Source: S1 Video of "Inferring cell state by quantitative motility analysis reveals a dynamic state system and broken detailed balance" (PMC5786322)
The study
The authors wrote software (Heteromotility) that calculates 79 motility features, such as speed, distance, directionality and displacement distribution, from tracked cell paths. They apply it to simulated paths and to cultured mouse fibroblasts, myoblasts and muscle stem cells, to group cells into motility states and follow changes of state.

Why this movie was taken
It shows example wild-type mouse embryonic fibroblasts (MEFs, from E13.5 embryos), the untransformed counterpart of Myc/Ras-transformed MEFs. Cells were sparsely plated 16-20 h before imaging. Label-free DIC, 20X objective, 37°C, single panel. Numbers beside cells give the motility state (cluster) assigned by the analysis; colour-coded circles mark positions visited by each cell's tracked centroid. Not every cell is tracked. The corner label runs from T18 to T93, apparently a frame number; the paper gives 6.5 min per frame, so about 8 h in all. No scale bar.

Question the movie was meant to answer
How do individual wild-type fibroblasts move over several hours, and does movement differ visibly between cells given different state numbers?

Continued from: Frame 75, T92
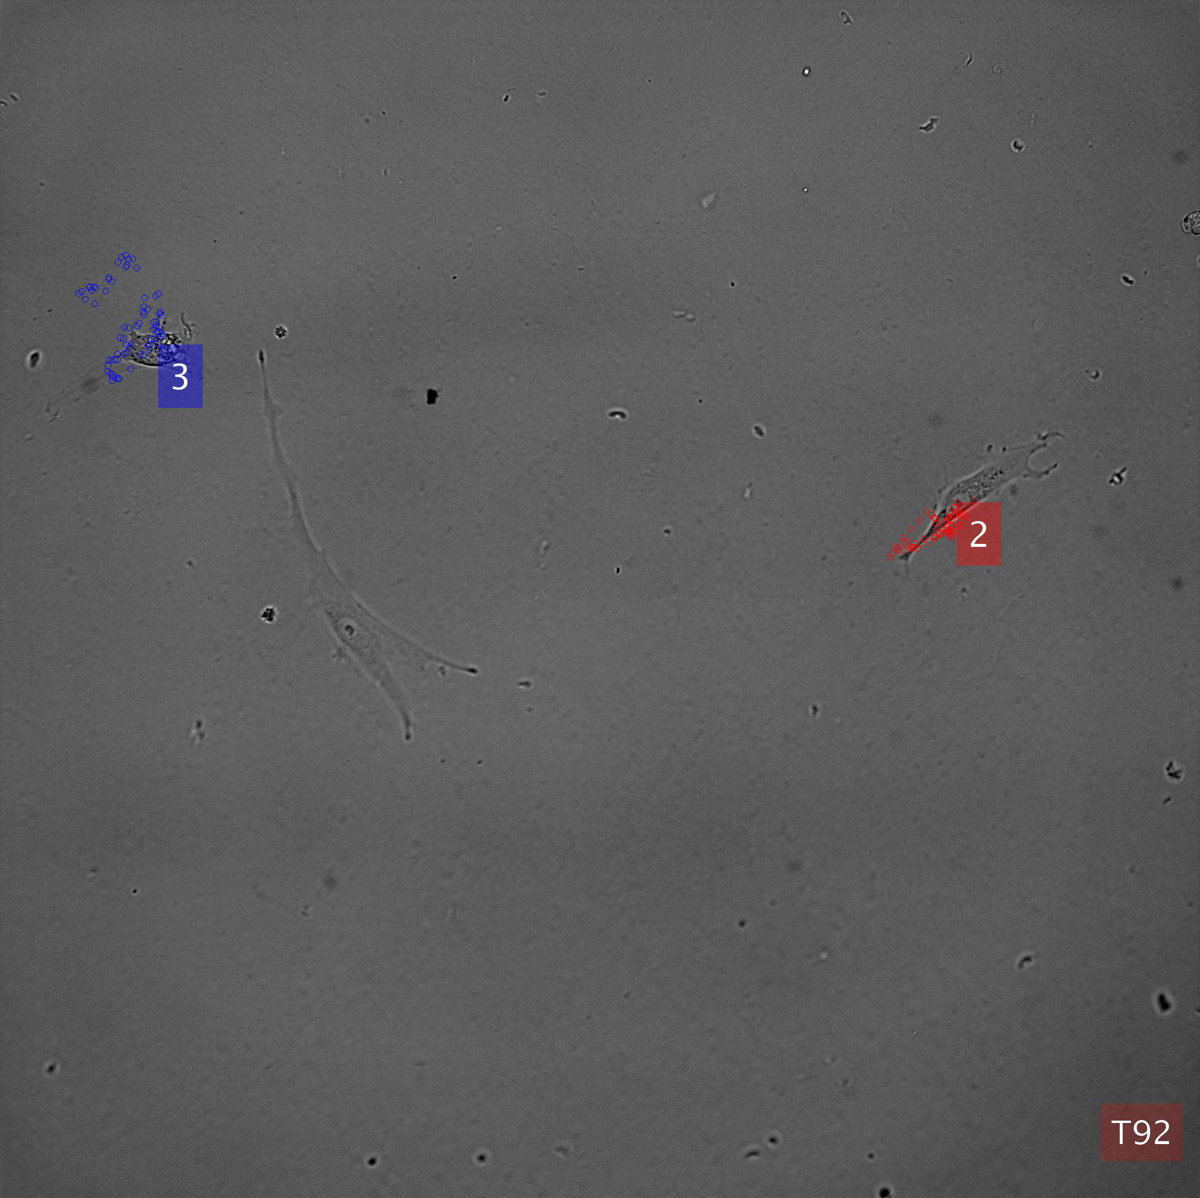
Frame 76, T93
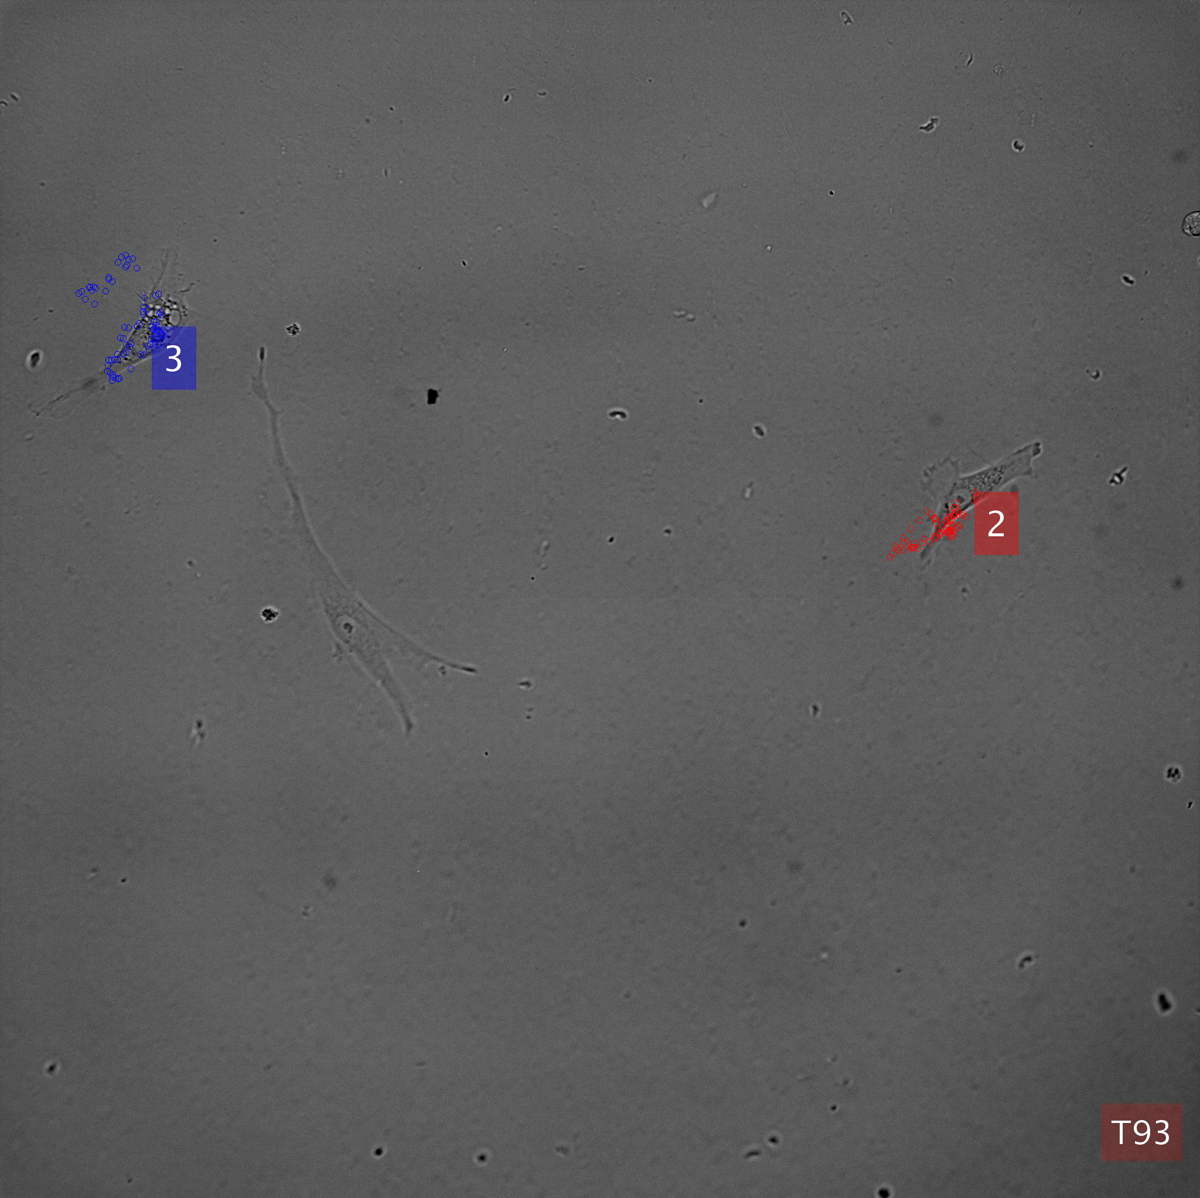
In this last 6.5-minute step, the state 2 fibroblast swapped one protrusion for another while still moving forward. The two-pronged front drew together into one blunt, dense tip, and a thin, ruffled lamella spread from the flank beside the nucleus. The tail shortened further, and the centroid advanced beyond its old patch. Probably front adhesions failed to mature, while the retracting rear freed membrane and actin for new Rac-driven assembly at the flank. Whether this side front would turn the cell is unknown.

The state 3 cell went from compact to stretched: its vesicle-rich body shifted away from the old shaft's side, yet the thin process there lengthened, and fine spikes appeared at the opposite end. It seems to be starting another two-ended contest.

The untracked cell held its shape and nuclear position, and the fourth cell stayed rounded. Both tracked cells took similar steps here, so their different ranges emerge only over hours, not from any one step.

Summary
Sparse fibroblasts move here by repeatedly choosing between competing protrusions. Fibroblasts are known to migrate discontinuously, with transient fronts and abrupt tail retractions (PMC10881163). The underlying mechanics, not imaged here, would be actin-driven spreading, integrin anchorage and myosin contraction.

At T18 three cells were spread without one clear front, and a fourth was rounded at the field edge. Both tracked cells had gathered into compact bodies at T26 and again by T39 (2.3 h), respreading in between. The state 3 cell then respread and changed direction several times. It was a taut spindle at T64 (5 h); its connection to the far lobe flattened to a thin sheet around T70 without breaking, tightened into a long shaft by T76 (6.3 h), and was lost between T88 and T89. The opposite front collapsed at T92, and the cell ended two-ended at T93 (8.1 h). It stayed one cell throughout. The state 2 cell remodelled around a small patch, with brief advances and one clear slide back, then elongated forward late.

The untracked cell extended arms while its nucleus crept. From about T45 the nucleus advanced faster behind changing branches, turned, and finally slipped back slightly. At the field edge, the fourth cell spread and retracted repeatedly and was round again by about T90, while a slender process from another cell grew in around T55 and disappeared at T78, leaving a fragment.

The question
The movie answers partly. Individual movement is clear: protrusions turn over within tens of minutes, and most fail to produce lasting travel. The tracked positions do differ in range: over about 50 minutes the state 3 centroid typically shifted about twice as far as the state 2 centroid, and its positions scatter about 1.7 times more widely. Yet comparing T18 with T93, their net displacements are nearly equal, so "roams wider" describes range and reversals, not final distance. Some steps partly reflect shape, because the centroid shifts as long arms form and sometimes jumps when the cell body does not. The untracked cell's nucleus travelled farthest, with a net distance about 2.5 times that of either tracked cell, but it has no state number. With one cell per state, and labels themselves derived from motility, no general difference can be established.

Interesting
1. *Collapse and respreading.* The state 3 cell often compacted before choosing a new direction, as at T26, T39 and T92, and state 2 was compact at the first two of these times. Contraction may erase polarity and permit reorientation. Moderately confident for state 3; the shared timing may be chance. Test: image RhoA and Rac1 biosensors, and inhibit ROCK mildly.

2. *A held tail.* The untracked cell's rear tip barely moved from T64 to T93 (about 3 h), while its nucleus advanced and later slipped back. Slow adhesion turnover may limit its travel and store elastic tension. The anchoring is clear; the mechanism is a guess. Test: image paxillin, cut the tail by laser and measure nuclear recoil, or inhibit calpain.

3. *Large vacuoles.* The state 3 cell gained large, clear vacuoles around T27, after a ruffled front folded back, and carried such vacuoles at many later times; round compartments also appeared at a ruffled tip at T89 to T91. In mouse embryonic fibroblasts stimulated with growth factor, ruffles close into macropinosomes (PMC4689489), so these could be macropinosomes supplying membrane and nutrients; they could also be signs of stress that alter motility. Low to moderate confidence. Test: fluorescent dextran uptake, lysosomal and viability dyes, and macropinocytosis inhibition, comparing reversal rates.

